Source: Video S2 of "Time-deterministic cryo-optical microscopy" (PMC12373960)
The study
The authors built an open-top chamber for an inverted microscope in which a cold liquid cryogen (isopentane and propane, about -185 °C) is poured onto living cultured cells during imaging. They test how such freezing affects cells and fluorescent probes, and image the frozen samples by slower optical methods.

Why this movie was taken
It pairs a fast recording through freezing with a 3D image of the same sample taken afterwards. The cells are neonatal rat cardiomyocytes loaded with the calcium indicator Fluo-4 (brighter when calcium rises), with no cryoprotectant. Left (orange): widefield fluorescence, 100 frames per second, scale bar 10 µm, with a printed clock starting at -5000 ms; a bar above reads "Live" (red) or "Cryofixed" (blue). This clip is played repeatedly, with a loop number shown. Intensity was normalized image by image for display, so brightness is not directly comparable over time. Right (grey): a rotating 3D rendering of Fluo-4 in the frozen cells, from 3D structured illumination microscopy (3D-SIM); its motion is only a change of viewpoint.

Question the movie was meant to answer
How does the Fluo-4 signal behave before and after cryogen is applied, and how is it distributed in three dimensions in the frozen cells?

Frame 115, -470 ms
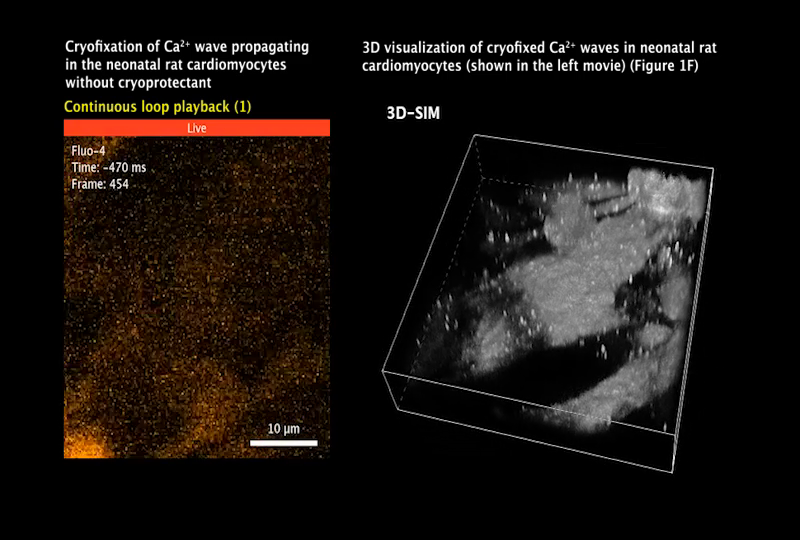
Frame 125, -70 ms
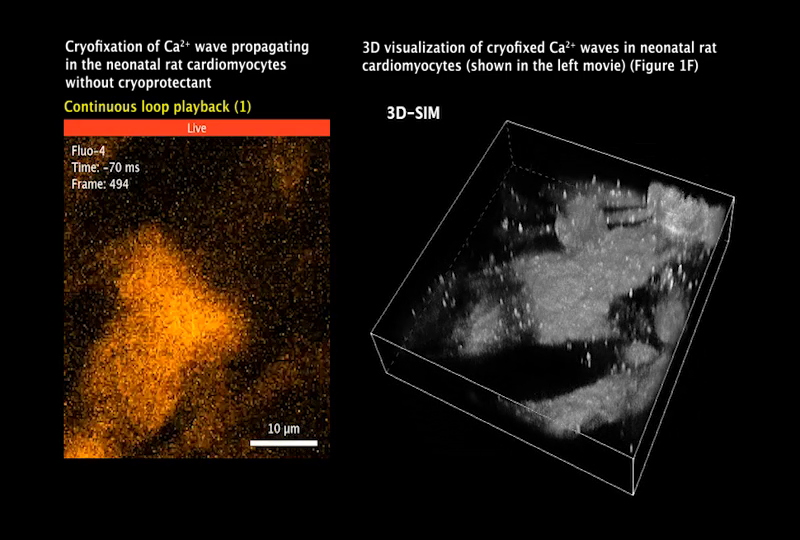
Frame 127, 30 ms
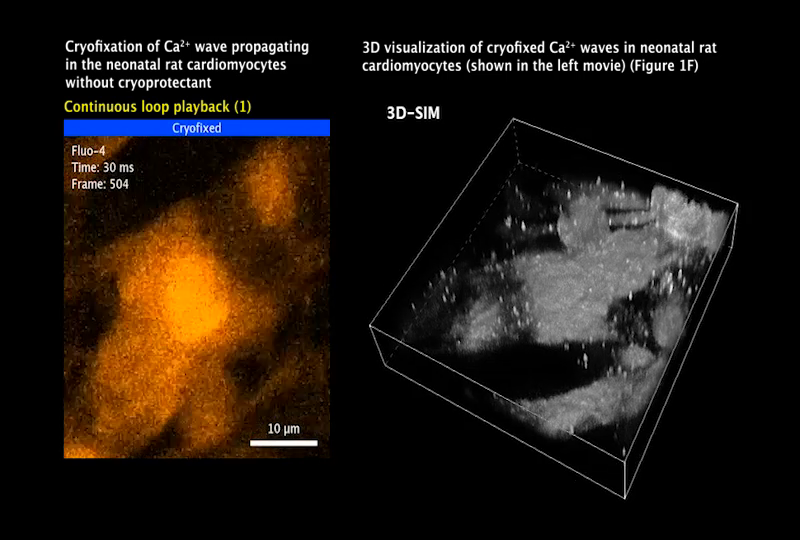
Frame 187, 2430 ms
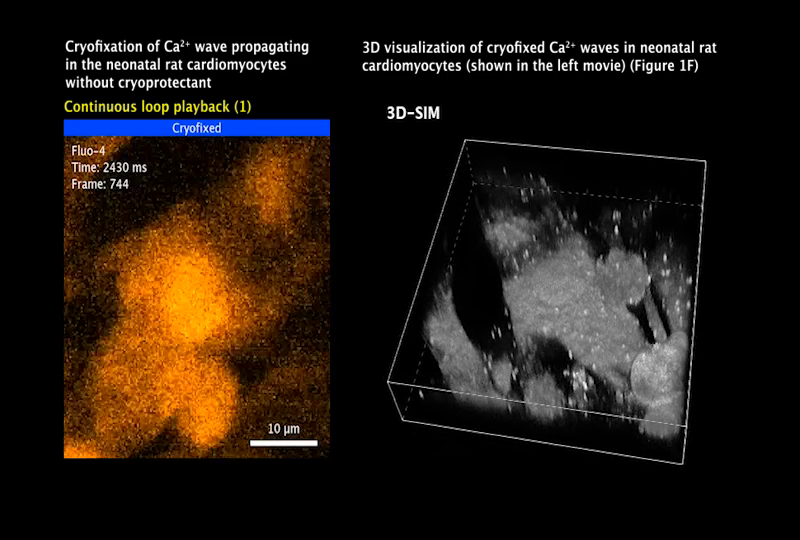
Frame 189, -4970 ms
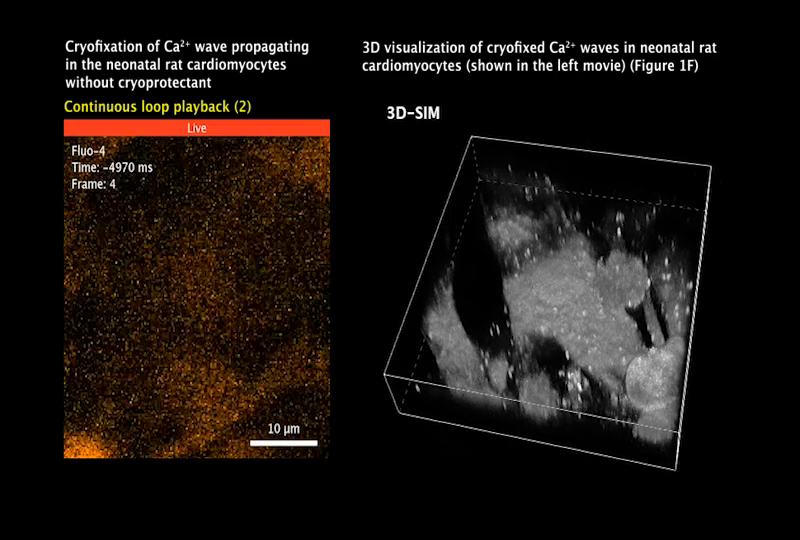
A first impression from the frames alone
A lobe brightens for hundreds of milliseconds after the wavefront has already stopped. The frames show the front essentially halted by 30 ms, while the lobe, dim in the live waves and at 0 ms, rises until about 430 ms, becomes one of the brightest structures, then stays. The notes list leak, uneven cooling or focal shift. A further possibility from established cardiac physiology is cold-triggered store release: rapid cooling is known to open ryanodine receptors (rapid cooling contracture). A region at another depth that cools more slowly could pass through that range before solidifying. If so, time-stamping would not be uniform through the sample. The 3D view, where a rounded domain overlies the broad cell, makes a depth difference plausible. Cause is inference.

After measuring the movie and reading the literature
Quiet frozen cell region seems to brighten late
After a calcium wave is frozen, one quiet rounded region grows about 1.8 times brighter relative to its neighbours over roughly 0.4 s; much of this can be explained by the known uneven effect of cold on the dye plus display rescaling, but why this region changes more than others is untested.

What cannot be decided comes first. No raw intensities, calcium-insensitive dye or temperature signal exist for this movie, so the cause of the late rise is untested. The large late rise also occurs in only 2 of 6 recordings: 15 of 49 quiet tiles in S2 and 76 of 121 in S1, but 0/116 in S6, 0/41 and 1/83 in the two S5 recordings, and 1/66 in S4.

What is seen is clear. In one freezing event, one rounded lobe of about 8 by 12 micrometres stayed dim (42 +/- 2.5) while live waves passed beside it. After freezing it rose in the display from 40 to 69 by 27 ms and 123 by about 400 ms, with a time constant of 110 ms, evenly across its area and with no loss of light around it. All 7 lobe tiles rose more than 1.3-fold after 20-50 ms, against 8 of 42 other quiet tiles.

Whether the lobe itself gained light is not settled. The authors rescale every frozen frame to the mean of a chosen area. A noise-based estimate says the wave-filled cytoplasm faded 29-58% from its peak while the lobe changed between +22% and -27%; signal-to-noise inside the lobe points up by 26%. So a fading reference explains part, perhaps most, of the rise.

The source paper plots that effect. In Fig. S7 (13 low-calcium and 10 high-calcium cells) quiet regions brighten about five- to six-fold on freezing and keep most of it, while calcium-rich regions double and return nearly to baseline. The eye-read ratio ends at 3.2-3.9; the lobe's is 2.8. Fig. S8 shows that the wavefront does not move between 0 and 200 ms, and the Discussion warns about dye environment.

Against this reading, Fig. S7 predicts only about 1.3-fold after 30 ms, where the lobe gains 1.76-fold, and whole-frame rescaling cannot single out one lobe. Quiet cytoplasm in S1 gains the same 1.76-fold, but the other recordings do not. Something local, such as dye environment, damage or temperature history, is therefore still needed. The thermocouple trace shows slow cooling for a few hundred milliseconds below -100 C.

Cold-triggered store release is not supported. It was shown in liquid muscle cooled to 3 C within 3 s; the lobe shows no wave response and no spreading front. A depth delay is unlikely because heat crosses such a thin film in about a millisecond (estimate) and cold arrives from above.

The nearest known result is the source paper's own Fig. S7. What is left as new is one unusually slow lobe in one event.

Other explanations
1. Cold-triggered store release, about 5%. FOR: rapid cooling releases SR Ca2+ in ferret heart (PMC3337403, opened); a real lobe-specific increase is not excluded by the +22/-27% proxy. AGAINST: lobe joined neither live wave; no spreading front; published release was measured in liquid, 24 to 3 C within 3 s, whereas a 40 um water layer here reached -100 C at 10,500 C/s. Needed tests (ryanodine, thapsigargin, calcium-insensitive dye) cannot be run.

2. Lobe-specific temperature history or late cooling, about 10%. FOR: below -100 C the thermocouple cooled at only 258 C/s for a few hundred ms, the right time scale; a dome in the 3D view appears to match the lobe by eye. AGAINST: heat should cross a roughly 7 um film in about 1 ms (my estimate), and cryogen comes from above. Needed test (temperature dye) cannot be run.

3. Focal shift, about 3%. FOR: SI reports drift with temperature. AGAINST: no halo lost outside the lobe. No beads in the movie.

4. Damage, leak, local ice or autofluorescence in the lobe, about 12%. FOR: no cryoprotectant in S2; authors raise autofluorescence and dye environment; would explain the lobe-specific excess. AGAINST: S1, with trehalose, shows the same x1.76 in quiet cytoplasm. S6, without trehalose, does not show a large late rise.

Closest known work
Nearest, opened: PMC12373960 (source paper). Same dye, cells and time scale; Fig. S7 already shows low-Ca2+ signal rising relative to high-Ca2+ signal after freezing. Left as new: one lobe that changes more (x1.76 against about x1.3 after about 30 ms) and more slowly than the averages, in one event.
PMC3337403 (opened): rapid-cooling SR release in ferret heart with fluo-3; liquid, 3 C within 3 s, skinned muscle, no freezing.
PMC5072694 (abstract only): Fluo-4 depends on temperature and pressure; no freezing.
PMC13388028 (abstract only): electron-transfer quenching is more active at higher temperature; a lead for mechanism only.
PMC6911106 (abstract only): freezing on a light microscope; no Fluo-4 time course in the abstract.

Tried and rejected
Focus shift: no compensating loss at the lobe edge. Propagation inside the lobe: six sub-spots have similar time constants. Loops as replicates: rejected, same recording. Lobe joining live waves: weak correlation with neighbouring cytoplasm (0.52), a few grey levels, could be spill. Absolute brightening: proxies disagree in sign for the lobe (+22%, -27%; SNR squared +26%), so undecided; pre-freeze slope estimates unstable in dim frames. General late rise in quiet regions: tested by tiles and found in only 2 of 6 recordings, so my first wording was narrowed. S4 freeze time was taken from the printed clock because the banner test failed; its pre-freeze window may overlap the evoked wave. Depth lag: disfavoured by estimate only. Lobe-to-dome match: by eye only.

